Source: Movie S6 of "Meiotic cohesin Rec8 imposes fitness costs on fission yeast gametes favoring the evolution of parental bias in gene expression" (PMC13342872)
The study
The authors ask whether the two look-alike gamete types, P (h+) and M (h-), contribute differently to the zygote, focusing on the meiotic cohesin subunit Rec8.

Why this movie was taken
To examine Rec8 made from the M-parent's allele relative to premeiotic DNA replication. Two crosses, one per row. Top: h- rec8-sfGFP x h+ rec8Δ. Bottom: the same, but the P-gamete also lacks mei3, a meiotic inducer expressed after gamete fusion. Columns, left to right: brightfield (gray); Rec8-sfGFP (green; faint dots and strings can be background); mTagBFP2 from an M-gamete-specific promoter (called blue, displayed cyan), marking M-gametes and, when it spreads into the partner, cell fusion; mCherry-Pcn1 (magenta), a replication-fork protein that forms nuclear foci during S-phase and is uniform in the nucleus otherwise. Yellow dashed lines outline the pair of interest (P, M); arrowheads mark Pcn1 foci (magenta), Rec8 signal (green) and spores (white). Printed clock 00:00 to 18:20 h:min, from movie start; about 10 min per distinct frame (inferred). Scale bars 2 µm.

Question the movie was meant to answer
In each cross, when do fusion and DNA replication occur, how much Rec8-sfGFP is present when replication starts, and what spores form?

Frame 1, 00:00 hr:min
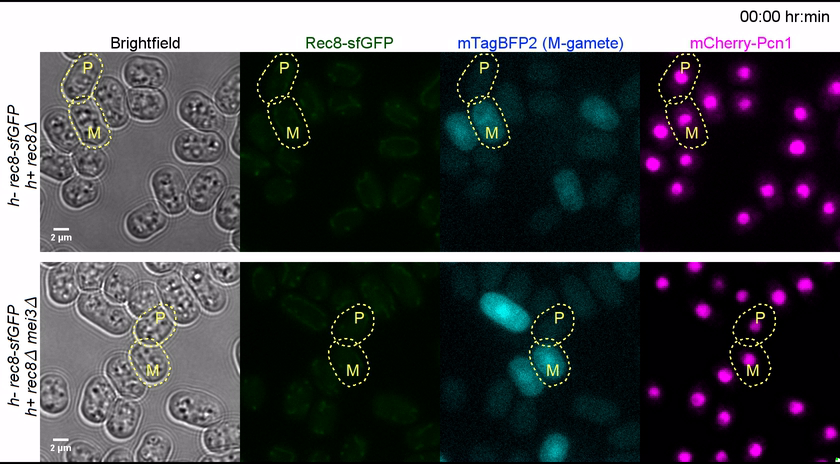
These are starved fission yeast cells, most of them haploid gametes that arrest in G1, court by pheromone and fuse. In earlier work, fusion brings the mating-type factors Pi and Mi together to switch on mei3. Mei3 inhibits the Pat1 kinase, freeing Mei2 to drive meiosis, and promotes premeiotic S-phase even without Mei2 (PMC7815208). Replication normally begins around nuclear fusion, and can start just before it (PMC8061692); two divisions follow and normally four spores form. Rec8 replaces much of the mitotic cohesin subunit Rad21, and cohesin must generally be in place during replication to hold sister chromatids together. With rec8 deleted in P, only the M-parent's allele can supply Rec8. Removing P's mei3 as well leaves only M's copy, which probably shifts the start of replication and so tests whether M-derived Rec8 has time to accumulate first.

Both marked pairs are still separate gametes. mTagBFP2 fills each M cell but is near background in its P partner, so the cytoplasms have not mixed, although the cells already touch. Each gamete keeps its own nucleus, with smooth mCherry-Pcn1 and no replication foci, consistent with a pre-S-phase arrest, although Pcn1 alone cannot distinguish G1 from G2. Rec8-sfGFP shows no nuclear accumulation; the faint dots and strings look like background. M-gamete promoter activity varies among the neighbours, as expected in a mixed, unevenly differentiating population.

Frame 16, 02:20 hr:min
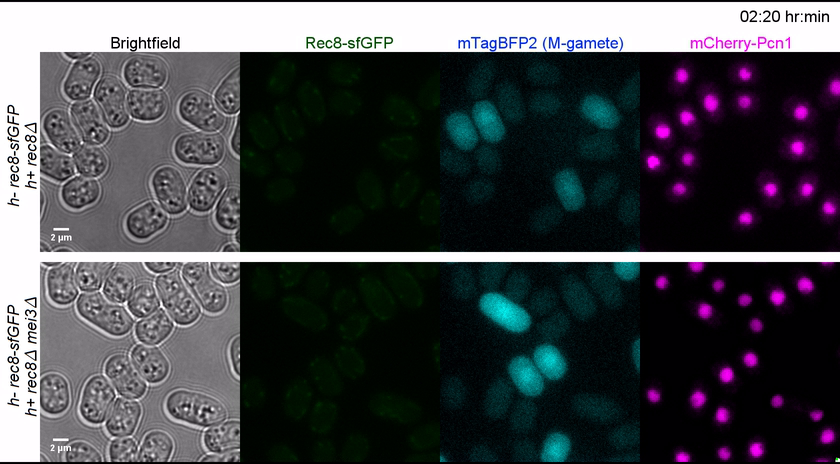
Neither marked pair has fused yet. mTagBFP2 has become brighter in several M-gametes, including the marked ones, while both P partners remain near background. M-specific transcription is therefore continuing, probably driven by ongoing pheromone exchange, while intact walls and membranes still separate the two cytoplasms. Each partner keeps its own nucleus with smooth mCherry-Pcn1, and Rec8-sfGFP has not risen above its background dots. This fits a meiotic programme that still awaits fusion; the missing mei3 in the lower P cell would not be expected to matter before then.

Not every cell is arrested. At 02:10–02:20 the single nucleus of a long neighbour in the lower cross stretches into two smaller nuclei that move toward opposite ends of the cell. With little mTagBFP2 and no Rec8 signal, this is most likely mitosis, perhaps one of the last divisions that starved fission yeast complete before arresting in G1.

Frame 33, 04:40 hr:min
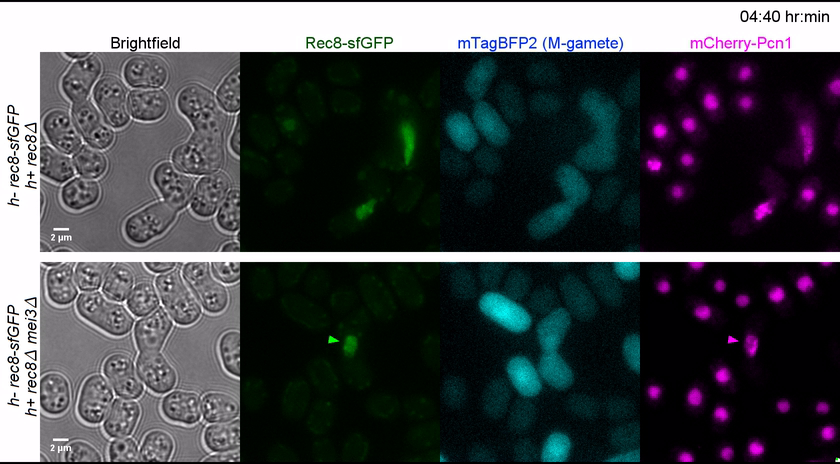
Both marked pairs have now fused, and the lower zygote has gone on to start DNA replication. There, mTagBFP2 begins entering P by about 03:50 while the nuclei are still apart. Rec8-sfGFP rises first in the M nucleus and by 04:20 is in both nuclei, now touching; by 04:30 they have joined, with mCherry-Pcn1 still smooth. Pcn1 foci become clear at 04:40, about 50 min after fusion. M-derived Rec8 was therefore made and shared before visible S-phase, and M's mei3 alone evidently suffices to trigger it.

The upper marked pair fused later, by 04:30. Rec8 is already faintly visible in its M nucleus at 04:20, before mTagBFP2 has detectably mixed, so the M allele starts being expressed at about the time of fusion or just before. The P nucleus has almost none at 04:40, and Pcn1 is smooth in both.

Two neighbouring upper zygotes that fused earlier are further on. One fused by 02:50 and has patchy Pcn1 by 03:20, while its nuclei are separate and Rec8 is still weak, especially in P; by 04:40 its joined, Rec8-bright nucleus is stretched, probably in horsetail movement, the microtubule-driven sweeping that helps homologues pair. The other fused by 04:10 and has patchy Pcn1 by 04:30. Both thus replicate about 30 min or less after fusion, against about 50 min in the lower zygote, a first hint that losing P's mei3 delays S-phase.

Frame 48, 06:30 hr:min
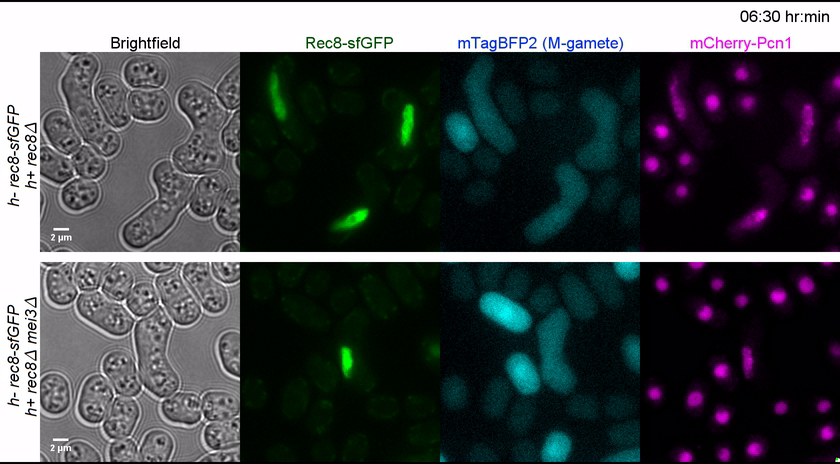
The upper marked zygote has entered S-phase before its nuclei joined, about 30 min after fusion. Pcn1 is still smooth at 04:50, but at 05:00 both separate nuclei carry foci while Rec8-sfGFP is weak, especially in the P nucleus, which must import it from the shared cytoplasm. The nuclei touch as a Rec8-lit dumbbell at 05:20 and form a single body by 05:30. Foci before nuclear fusion are normal in fission yeast (PMC8061692), so it is the lower zygote that is unusual: it took about 50 min and had completed nuclear fusion, with Rec8 throughout, before foci appeared. Above local background, its nucleus held about 1.5 times the Rec8 of the upper M nucleus and over three times that of the upper P nucleus when foci appeared. All three upper zygotes started sooner after fusion than the lower one, so losing P's mei3 goes with later replication. A probable reason is that M's mei3 must wait for the Mi–Pi complex to reach it, or that one copy inactivates Pat1 more slowly; the movie does not report Mei3. M-derived Rec8 thus gains time to reach P's chromosomes.

Rec8 then keeps rising in both zygotes, ending much brighter than at S-phase onset. Upper Rec8 is therefore late rather than absent, and late-loaded cohesin may hold sisters together less well. Both nuclei now stretch and change shape between frames, consistent with horsetail movement.

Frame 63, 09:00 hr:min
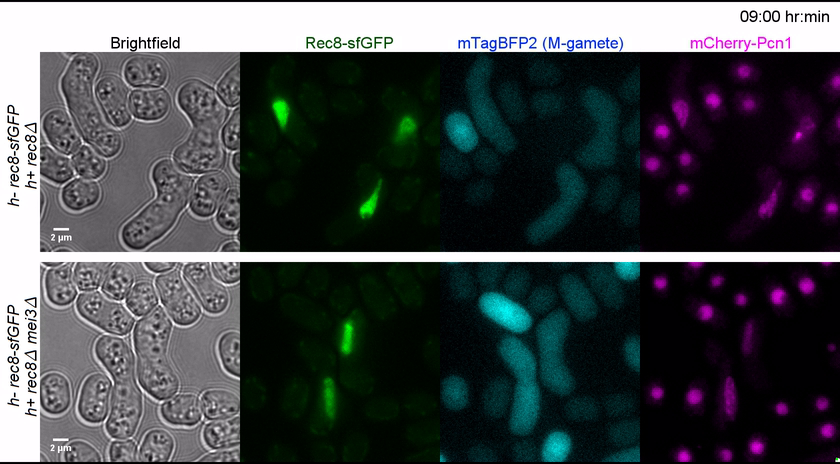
The marked zygotes are still in prolonged meiotic prophase, and neither has divided. Their Rec8-rich nuclei alternate between compact and stretched, tapering shapes and change position within the cell, strengthening the case for horsetail movement. In such movement, dynein pulls the nucleus by its spindle pole body and clustered telomeres, helping homologues align. Rec8 remains strong, so M-derived supply eventually fills the zygotic nucleus in both crosses, whatever its amount at replication.

In one upper neighbour Rec8 and Pcn1 blur together at 08:40–08:50, so its nucleus has mainly moved out of focus. By 09:00 it is back, more compact and with less Rec8 than before, so sweeping may be ending there.

A second lower-cross pair repeats the delayed start of replication. mTagBFP2 enters its partner at 06:50 while the nuclei stay well apart with smooth Pcn1. Rec8 rises first in the M nucleus and by 07:40 is in both, now touching, with Pcn1 still smooth. At 07:50 the nuclei have joined, Rec8 is clear throughout, and Pcn1 becomes brighter and patchy, so S-phase starts about 60 min after fusion. In this pair too, replication waits until after nuclear fusion and finds Rec8 already present, unlike the upper zygotes, which began within about 30 min. The nucleus is then elongated and still textured by 08:40.

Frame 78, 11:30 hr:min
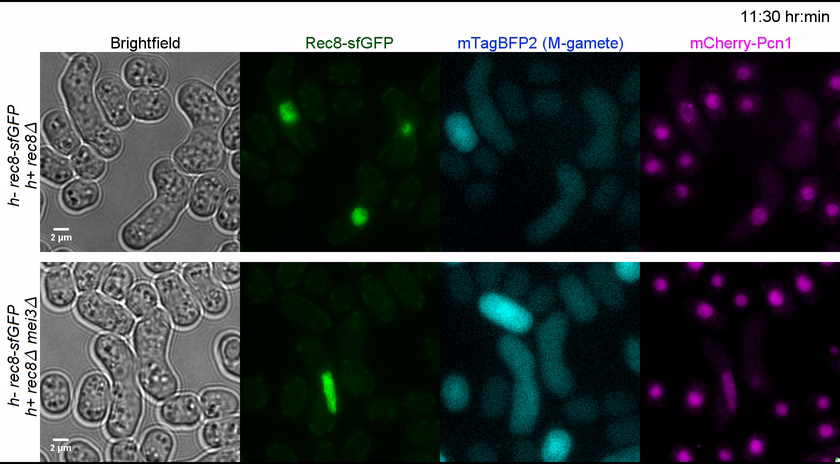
The zygotes are now leaving the horsetail stage, and the lower marked zygote has completed anaphase I. Its nucleus becomes compact and rounded from about 09:50 to 10:40. By 10:50 it has split into two small daughter nuclei at opposite ends, each holding mCherry-Pcn1, and about 90% of the Rec8-sfGFP has gone, just over six hours after replication began. A loss this abrupt, coinciding with separation, fits separase cleaving chromosome-arm cohesin. The two daughters keep Pcn1 for about half an hour; by 11:30 it has spread through the cell. In other work nuclear proteins leak out transiently at anaphase II although the envelope stays intact (PMC4735346), so this zygote is probably entering the second division.

The upper zygotes also stop sweeping but do not split. One neighbour's nucleus is round and nearly stationary from about 09:10, another's from about 10:00–10:20, while the marked one stays stretched until 11:00 and is compact by 11:30. The first loses Rec8 gradually, leaving a small bright spot by 11:30, when its Pcn1 is also fading from the nucleus. That spot could be protected centromeric Rec8 or simply condensed chromatin.

The later-fusing lower zygote still has a stretched, Rec8-rich nucleus. No spores are visible.

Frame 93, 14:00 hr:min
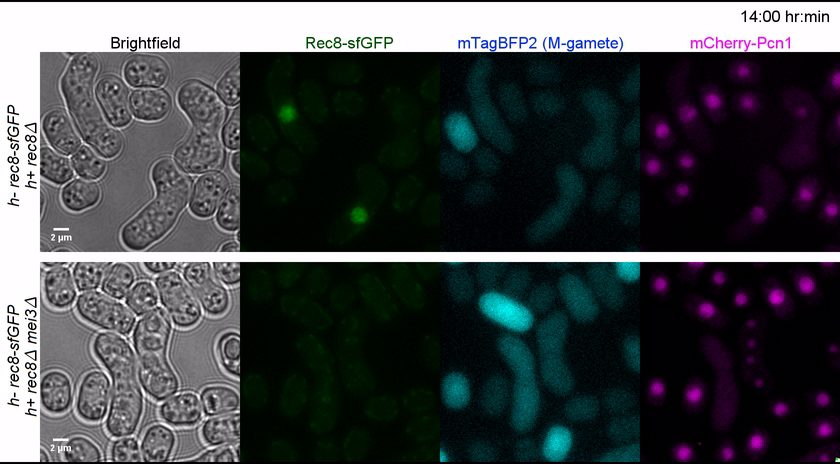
The marked lower zygote has completed the nuclear divisions. mCherry-Pcn1, dispersed at 11:30–11:40, begins returning to small bodies at 11:50 and forms a row of four by about 12:30, most likely the meiosis II products re-importing Pcn1. Rounded outlines emerging in brightfield by 14:00 are probably forming spores. Rec8 that accumulated before replication in this zygote is thus followed by a four-nucleus outcome.

Its later-fusing neighbour goes through the same sequence. The stretched nucleus becomes compact by 12:20 and at 13:10 is two separated daughters, with much dimmer Rec8-sfGFP that fades over the next half hour. Both daughters keep Pcn1 until 13:40, and it then spreads through the cell by 13:50, probably at anaphase II. The order is anaphase I with cohesin cleavage first, nuclear leakage about 40 min later.

The third upper zygote does both at once. At 11:40 its residual Rec8 and its nuclear Pcn1 vanish together with no separating daughters resolved. One clear Pcn1 body returns by about 12:00, followed by a much fainter one in the other half of the cell, instead of four equal nuclei. The other two upper zygotes remain undivided with round, Rec8-containing nuclei, one for over three and a half hours, whereas the lower nuclei stayed compact for less than an hour. Their Rec8 falls gradually by about half, through turnover or bleaching rather than abrupt cleavage. They appear stalled before anaphase I, perhaps by a checkpoint responding to poorly repaired or poorly cohered chromosomes; in other work unrepaired recombination breaks prolong the post-horsetail stage through Rad3 and Chk1 (PMC5674143).

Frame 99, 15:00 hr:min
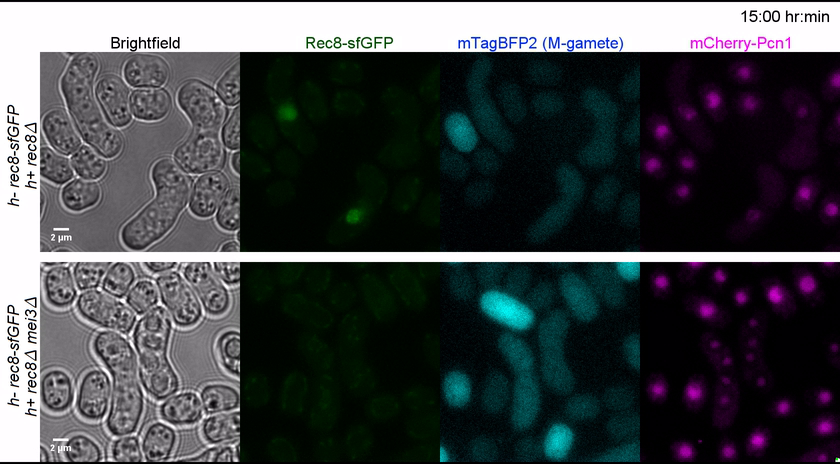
The second lower-cross zygote has now completed its nuclear divisions too. Its mCherry-Pcn1, diffuse at 14:00, gathers into small bodies from 14:10 and into four along the cell by about 14:20. This is 60–70 min after its daughters separated at anaphase I and about 20–30 min after Pcn1 leaked out, close to the timing in the marked zygote, and fits meiosis II products re-importing Pcn1. Rec8-sfGFP stays at background in both, as expected once the remaining centromeric cohesin has been cleaved. In the marked zygote the rounded outlines sharpen in brightfield, probably as forespore membranes close around each nucleus and spore walls are laid down.

The upper cross remains out of step. Two zygotes still hold Rec8 in one undivided nucleus; in one, the Rec8 and Pcn1 become smaller and uneven by 14:50–15:00, possibly from chromosome condensation or the start of division. The third zygote still shows one clear Pcn1 body and a much fainter one. A large rounded outline develops in the half with the fainter body and encloses it, perhaps an early abnormal spore, though a vacuole could look similar.

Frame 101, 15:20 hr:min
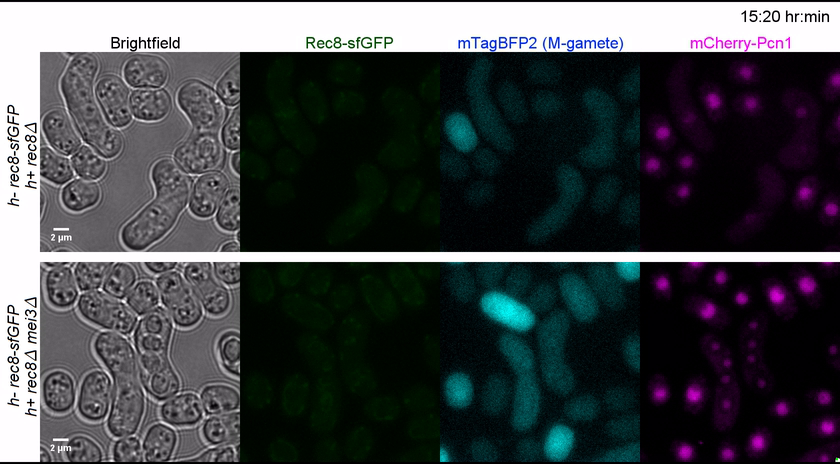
The two stalled upper-cross zygotes have abruptly lost their nuclear Rec8-sfGFP. Both still hold it at 15:00, but by 15:10 only a faint haze remains, and by 15:20 they are at background. Most of their mCherry-Pcn1 leaves the nucleus in the same ten minutes, leaving only a small faint remnant, while mTagBFP2 stays inside the cells and the neighbours' Pcn1 nuclei stay sharp, arguing against lysis or focus loss. After hours of slow fading, the sudden drop fits late anaphase entry, with the APC/C freeing separase to cleave cohesin. The smaller, uneven nucleus at 15:00 was thus probably a prelude to division. In the lower cross, Pcn1 stayed in two daughter nuclei for about 40 min after Rec8 loss and leaked only later, as expected for anaphase II; here cohesin loss and leakage coincide, as they did in the third upper zygote. The first and second divisions may therefore have collapsed into one, although leakage alone would also thin Rec8. No pair of separating Rec8 bodies or residual centromeric spot is resolved, so chromosome segregation is unproven. The near-simultaneous loss in two cells may be coincidence.

In the lower cross, the marked zygote's four rounded spore outlines become more distinct, and both zygotes keep four discrete, clearer Pcn1 nuclei, consistent with continued nuclear import. The third upper zygote still shows one clear Pcn1 body and its large rounded outline.

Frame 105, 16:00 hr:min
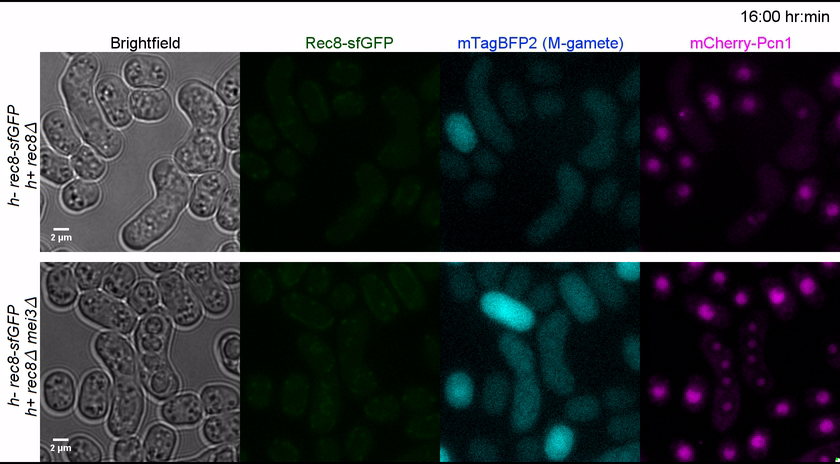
The two late upper-cross zygotes are re-forming nuclei that can import Pcn1, but few of them. In the marked zygote a single body, reduced to a faint remnant when Rec8-sfGFP vanished, regains Pcn1 by about 15:30 and stays alone near the middle of the cell. In the other, one dim body brightens by 15:30 and from 15:40 is two or three small bodies touching each other in the P half. Both patterns persist to 16:00. This supports meiotic exit rather than lasting nuclear leakage. Pcn1 is back 20–30 min after it left, much like the 20 min between leakage and return in the lower cross, but there an anaphase I with two separate daughters came about 40 min earlier and here none was seen. These zygotes may thus have skipped or merged one division, with the chromosomes left close together. Nuclei out of focus could be missed, and mis-segregated chromosomes are a guess.

In the lower cross, the marked zygote's spore outlines gain sharper, darker rims, consistent with wall deposition, and its four Pcn1 nuclei stay in a row. Its neighbour also keeps four discrete nuclei, with only indistinct curved outlines so far. The third upper zygote retains its large rounded outline without a resolved set of four nuclei.

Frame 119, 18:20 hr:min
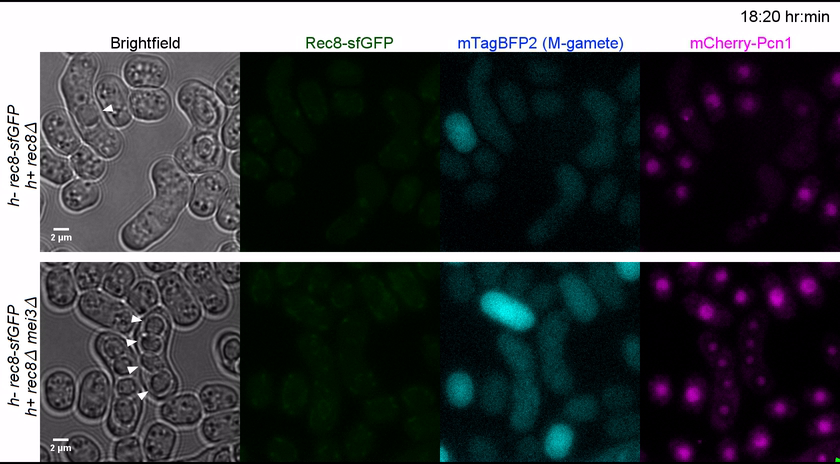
The lower-cross zygotes complete normal-looking sporulation. In the marked one, four rounded spores stand in a row with thick, dark rims, consistent with walls laid down around each meiotic product. In its neighbour, vague curves at 16:20 become four separate bodies by about 17:40, each roughly matching a discrete mCherry-Pcn1 nucleus.

The upper cross stays abnormal. The marked zygote forms a single spore-like body, recognisable from about 17:10, around its lone Pcn1 body. Another shows two or three small Pcn1 bodies crowded together in one half but no clear spore outlines. The third now has two large rounded outlines, one around its clear Pcn1 body and one around a second, several-fold fainter body. It therefore probably makes two spores with very unequal nuclei, or one whose nucleus is partly out of focus.

Rec8 was weak at replication in the marked upper zygote but already present throughout the fused nuclei of the lower ones. Delaying S-phase by removing P's mei3 thus probably lets M-derived Rec8 build cohesion in time; later accumulation apparently cannot compensate. Only a few zygotes are seen, and spore viability is untested.

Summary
Fission yeast gametes court, fuse and enter meiosis when Pi and Mi together induce mei3. Mei3 inactivates Pat1, and the Rec8 cohesin made must hold newly replicated sister chromatids together. The lower marked pair fused by about 03:50. Its nuclei had joined and contained M-derived Rec8 by 04:30, and Pcn1 foci appeared at 04:40. The upper pair fused by 04:30 and showed foci at 05:00 in still-separate nuclei with weak Rec8. Its nuclei joined by 05:30.

Rec8 then became strong in both crosses, and the nuclei stretched and changed position, consistent with horsetail movement. The lower zygote split into two nuclei and lost about 90% of its Rec8 at 10:50 (anaphase I), briefly released Pcn1 around 11:30 (probably anaphase II), had four Pcn1 nuclei by 12:30 and carried four spores by the end. A second lower zygote followed the same course. Upper nuclei instead stayed round and undivided for hours, then lost Rec8 and nuclear Pcn1 in one step (11:40 in one zygote, 15:10 in two, including the marked one). They re-formed few Pcn1 bodies, and sporulation was abnormal.

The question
Largely answered for these zygotes. In three upper zygotes replication began about 20–30 min after fusion, before or as the nuclei joined, with weak Rec8, especially in the P nucleus. In two lower zygotes it began after about 50 and 60 min, once the nuclei had joined and Rec8 was throughout (04:40, 07:50). At foci onset the lower marked nucleus held about 1.5 times the Rec8 of the upper M nucleus and over three times that of the upper P nucleus. At 18:20 the upper marked zygote has one spore-like body, while both lower zygotes have four spores.

The evidence is five zygotes at 10-min sampling, with the 04:00 frame absent. Delayed S-phase rescuing M-derived Rec8 function fits, but cohesion, Rec8 loading and spore viability were not measured. Companion movies agree: the M-only rec8 cross again yields a single marked spore (Movie S5), and its histone movie marks five chromatin bodies instead of four (Movie S3).

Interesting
1. Upper zygotes held round, undivided nuclei for about 2.5–5 h, against less than 1 h in the lower cross. A checkpoint may restrain anaphase until it is overridden. Unrepaired recombination breaks are known to prolong this post-horsetail stage through Rad3 and Chk1, without Mad2 (PMC5674143). I am fairly sure of the stall but unsure of its cause. Deleting rad3 or chk1, mad2, or rec12 while imaging securin and spindles would separate the possibilities.

2. In the lower cross Rec8 loss precedes Pcn1 leakage by about 40 min, but in all three upper zygotes the two coincide. Nuclear leakage normally marks anaphase II (PMC4735346), so the upper zygotes may merge or skip a division. Confidence is moderate for the coincidence and low for its meaning, because small nuclei could be out of focus. Labelled histone, spindle poles and centromeres in z-stacks would show how many divisions occur.

3. The third upper zygote formed two large rounded outlines, one around a clear Pcn1 body and one around a several-fold fainter body (18:20). Forespore membranes may enclose whatever chromatin they meet, so spore building may proceed despite unequal segregation. Confidence is low to moderate. Psy1 for membranes, a histone marker and tetrad dissection would test it.

